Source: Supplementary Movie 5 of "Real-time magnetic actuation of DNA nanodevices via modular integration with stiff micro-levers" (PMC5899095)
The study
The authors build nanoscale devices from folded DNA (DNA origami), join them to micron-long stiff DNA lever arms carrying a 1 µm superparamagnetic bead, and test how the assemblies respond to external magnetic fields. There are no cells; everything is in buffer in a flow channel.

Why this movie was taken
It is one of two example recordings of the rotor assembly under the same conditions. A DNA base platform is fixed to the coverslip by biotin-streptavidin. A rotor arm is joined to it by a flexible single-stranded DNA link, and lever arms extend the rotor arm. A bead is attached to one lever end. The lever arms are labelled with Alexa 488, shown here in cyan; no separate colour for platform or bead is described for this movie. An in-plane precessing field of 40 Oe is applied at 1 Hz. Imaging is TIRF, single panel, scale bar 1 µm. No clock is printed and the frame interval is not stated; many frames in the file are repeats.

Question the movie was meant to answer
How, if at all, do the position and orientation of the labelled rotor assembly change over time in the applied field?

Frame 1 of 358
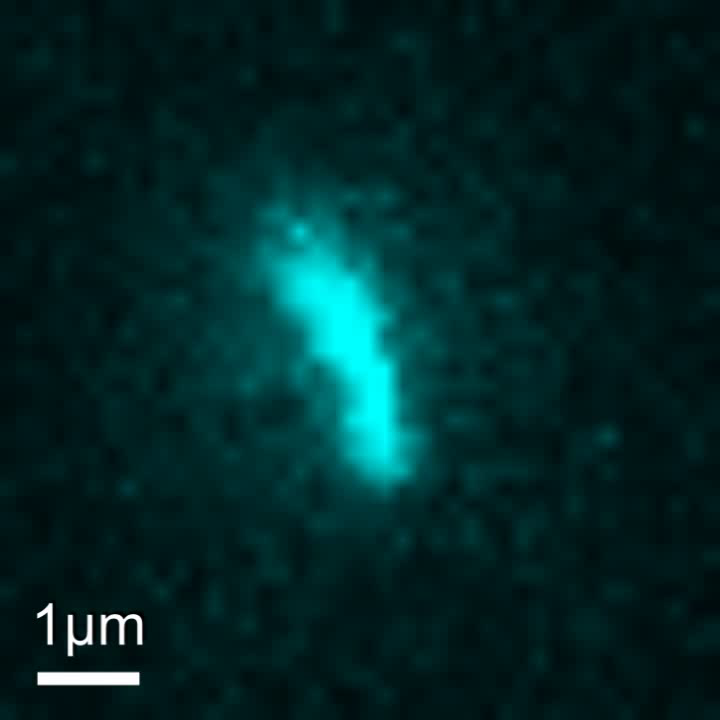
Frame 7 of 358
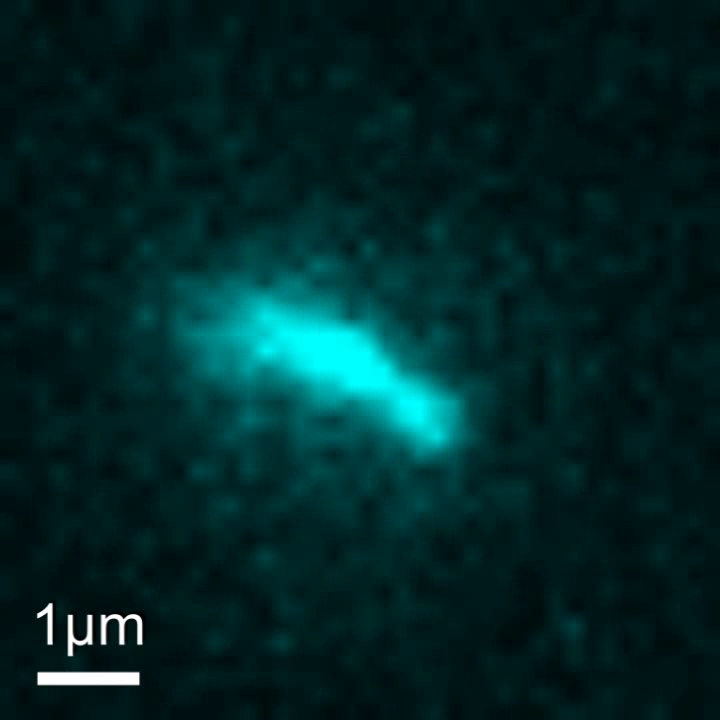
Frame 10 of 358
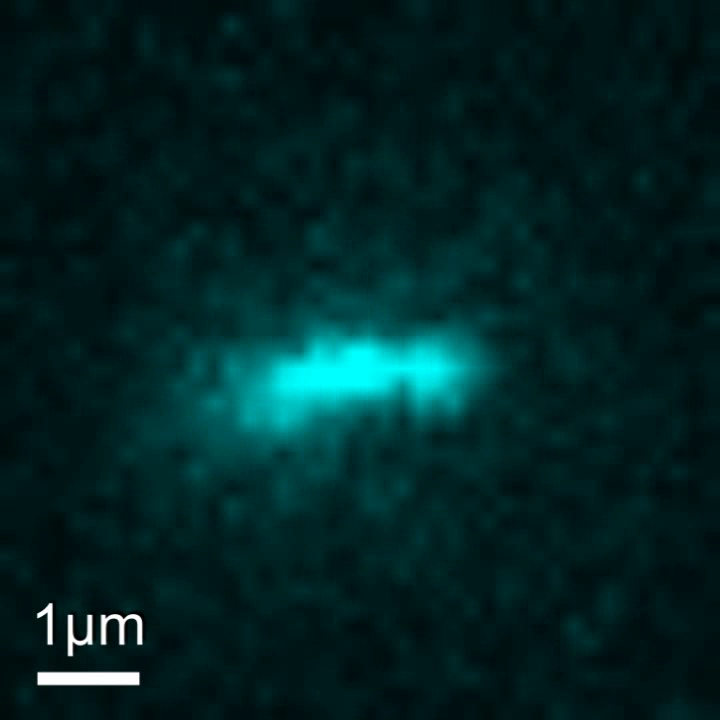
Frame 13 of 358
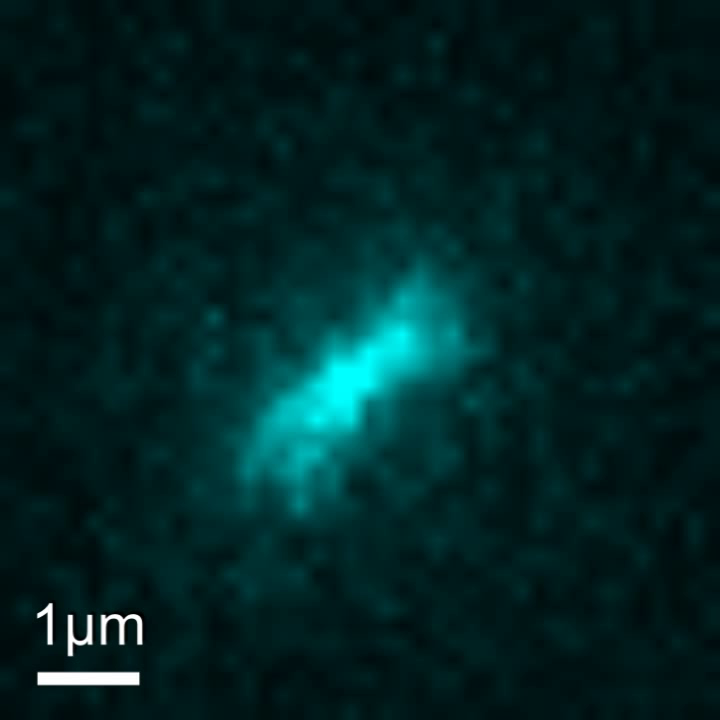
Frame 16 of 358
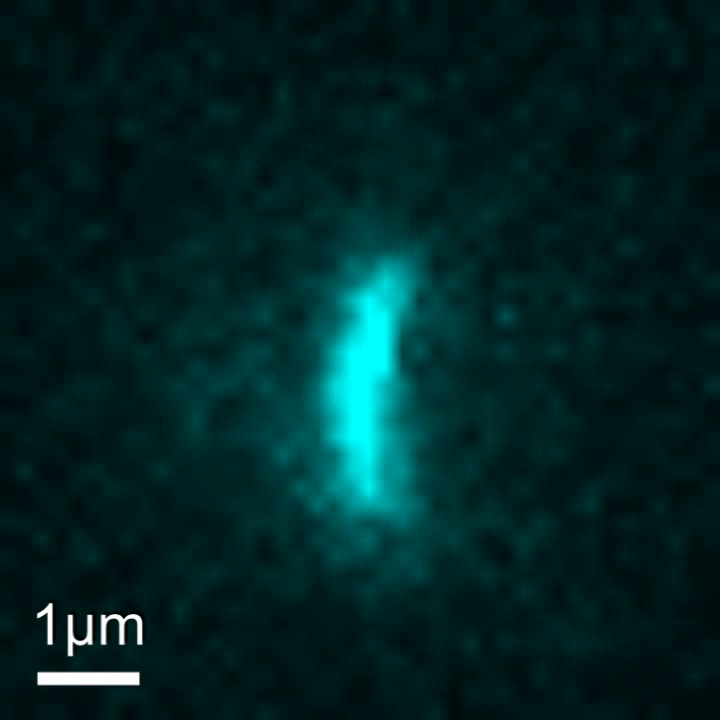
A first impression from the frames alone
The bend has a handedness: the shorter arm trails the direction opposite the longer arm. Seen: in clear exposures (for example 7, 16, 21, 62, 92, 224, 275) the shorter arm points clockwise of the straight continuation of the longer arm, while the rotor turns counter-clockwise. The shorter arm therefore lags. Inference: this is the sense expected if torque enters through the longer arm and the shorter one is dragged passively through buffer on a compliant junction, which would also suggest that the bead is on the longer arm. A built-in angled junction gives the same picture by chance in half of rotors, so one rotor turning one way cannot decide.

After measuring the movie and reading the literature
A spinning DNA rotor keeps one-sided bend
In one movie of one magnetically turned DNA rotor, the two arms keep a bend of about 14 degrees to the same side in all 107 distinct exposures; why is untested, because the field is never reversed or switched off, but the bend does not grow with turning speed, which fits a built-in kink better than an arm dragging through the water.

The test that would settle the cause, reversing or switching off the field on one rotor, is not available in any movie I opened. So the bend is seen; its cause is inferred.

Seen: the rotor is a pair of stiff DNA levers joined to a central brick that swivels on a platform, with a bead on one free end. In Movie 5 the shorter arm points clockwise of the straight continuation of the longer arm in 107 of 107 distinct exposures of this one rotor, by 14.5 degrees (sd 3.2), in every lab direction and throughout. The rotor advances 36.4 degrees per exposure, counter-clockwise if 1 Hz is not aliased. Simulated straight rods read zero and mirrored kinks read negative. So the handed bend is real.

Untested: why. Lag from viscous drag should grow with speed. In Movie 5 the slope is -0.20 (95% CI -0.34 to -0.07), where proportional lag predicts +0.40, and the speed estimates are good enough (reliability 0.84). A spontaneous slowing left the bend at 15.9 degrees, but that is four exposures picked afterwards. In Movie 7 a bend of one sign remains in 86% of 22 stalled exposures, 7.1 +/- 1.4 degrees. The field still pulls during a stall, and while moving the sign there is random, so this supports a static bend only weakly.

Other rotors are split. Movie 11's right rotor bends in the same sense in 88-89% of 74 exposures, with an outer arm 19 degrees forward in all 74. Movie 6 is nearly straight with the opposite sign, -2 to -4 degrees in 177, though glare hides its bright end. That is one of two.

A rival is that the bead flexes its own arm forward. Movie 11 fits. But the long arm in Movie 5 is only weakly curved (forward in 64% of 107), and Movie 2's lever curves backward by 7.6 degrees at 1 Hz and 7.8 at 2 Hz, no change on doubling the frequency.

The paper does not discuss a bend in the passages I read, yet Fig. 5a shows an arched rotor and field-free TEM shows kinked rods. Fig. 2 draws it straight. The nearest other opened paper, PMC13579214, treats lag of a whole rotor behind the field.

My reading, for this rotor only: built-in kink 68%, drive flexing of the bead arm 17%, passive lag 10%, artefact 5%. It is a modest, mostly ordinary result.

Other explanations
(a) Passive drag lag of the short arm (first reader), about 10%. For: sense is right in Movies 5 and 11. Against: speed test; Movie 6; rough slender-rod estimate (inference: about 10 pN nm on a 1.2 um arm at 1 Hz, bending an intact lever of 22-50 um persistence length only 1-3 deg, more near the wall). A soft junction could amplify it. (b) Drive-induced flexing of a bead-bearing arm, about 17%. For: Movie 11's faint outer arm lies 19 deg forward of its core in 74 of 74 exposures; load limited by field torque need not scale with speed. Against: Movie 5's long arm itself is only weakly curved forward (64% of 107); the single lever of Movie 2 curves the other way, -7.6 +/- 0.9 deg at 1 Hz and -7.8 +/- 1.6 at 2 Hz, with no change on doubling frequency (3 Hz too blurred: -5.4 +/- 3.1); Movie 6 lacks it. (c) Imaging artefact, about 5%: straight-rod blur gives 0 deg and the bend is isotropic, but a rotor-fixed out-of-plane tilt seen by TIRF is not excluded.

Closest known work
Nearest opened: PMC5899095 (source): same rotor, arched and kinked rods visible but bend and its sense not measured. PMC13579214 Magnetic DNA Origami Nanorotors (opened, selected passages): lag of a whole rotor behind a rotating field as a torque balance with viscous drag and surface terms; not bending between arms. Abstracts only, not opened: PMC11066961 (intrinsic anisotropy of DNA origami rotors, electric drive); PMC8571375 and PMC7806117 (flexible tails driven magnetically, the general physics of viscous bending). What is left as new is only the measured size, sign and speed-independence of the bend in this rotor.

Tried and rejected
A check: first body-frame pass on Movies 2 and 7 failed because scale-bar text entered the mask; both were redone. Movie 6 was redone after the same fault with the same conclusion. My earlier statement that the long arm curves forward along its length, read from the mean image, is not well supported per exposure (64% of 107), so it is withdrawn as evidence for drive flexing. Bend against previous step alone: rho -0.13, p 0.17. Movie 7 unsigned bend, moving minus stalled: +1.6 deg, CI -3.5 to +10.7, inconclusive. Movie 8 reverses direction but bead glare covers the driven arm, so it was not a reversal test.

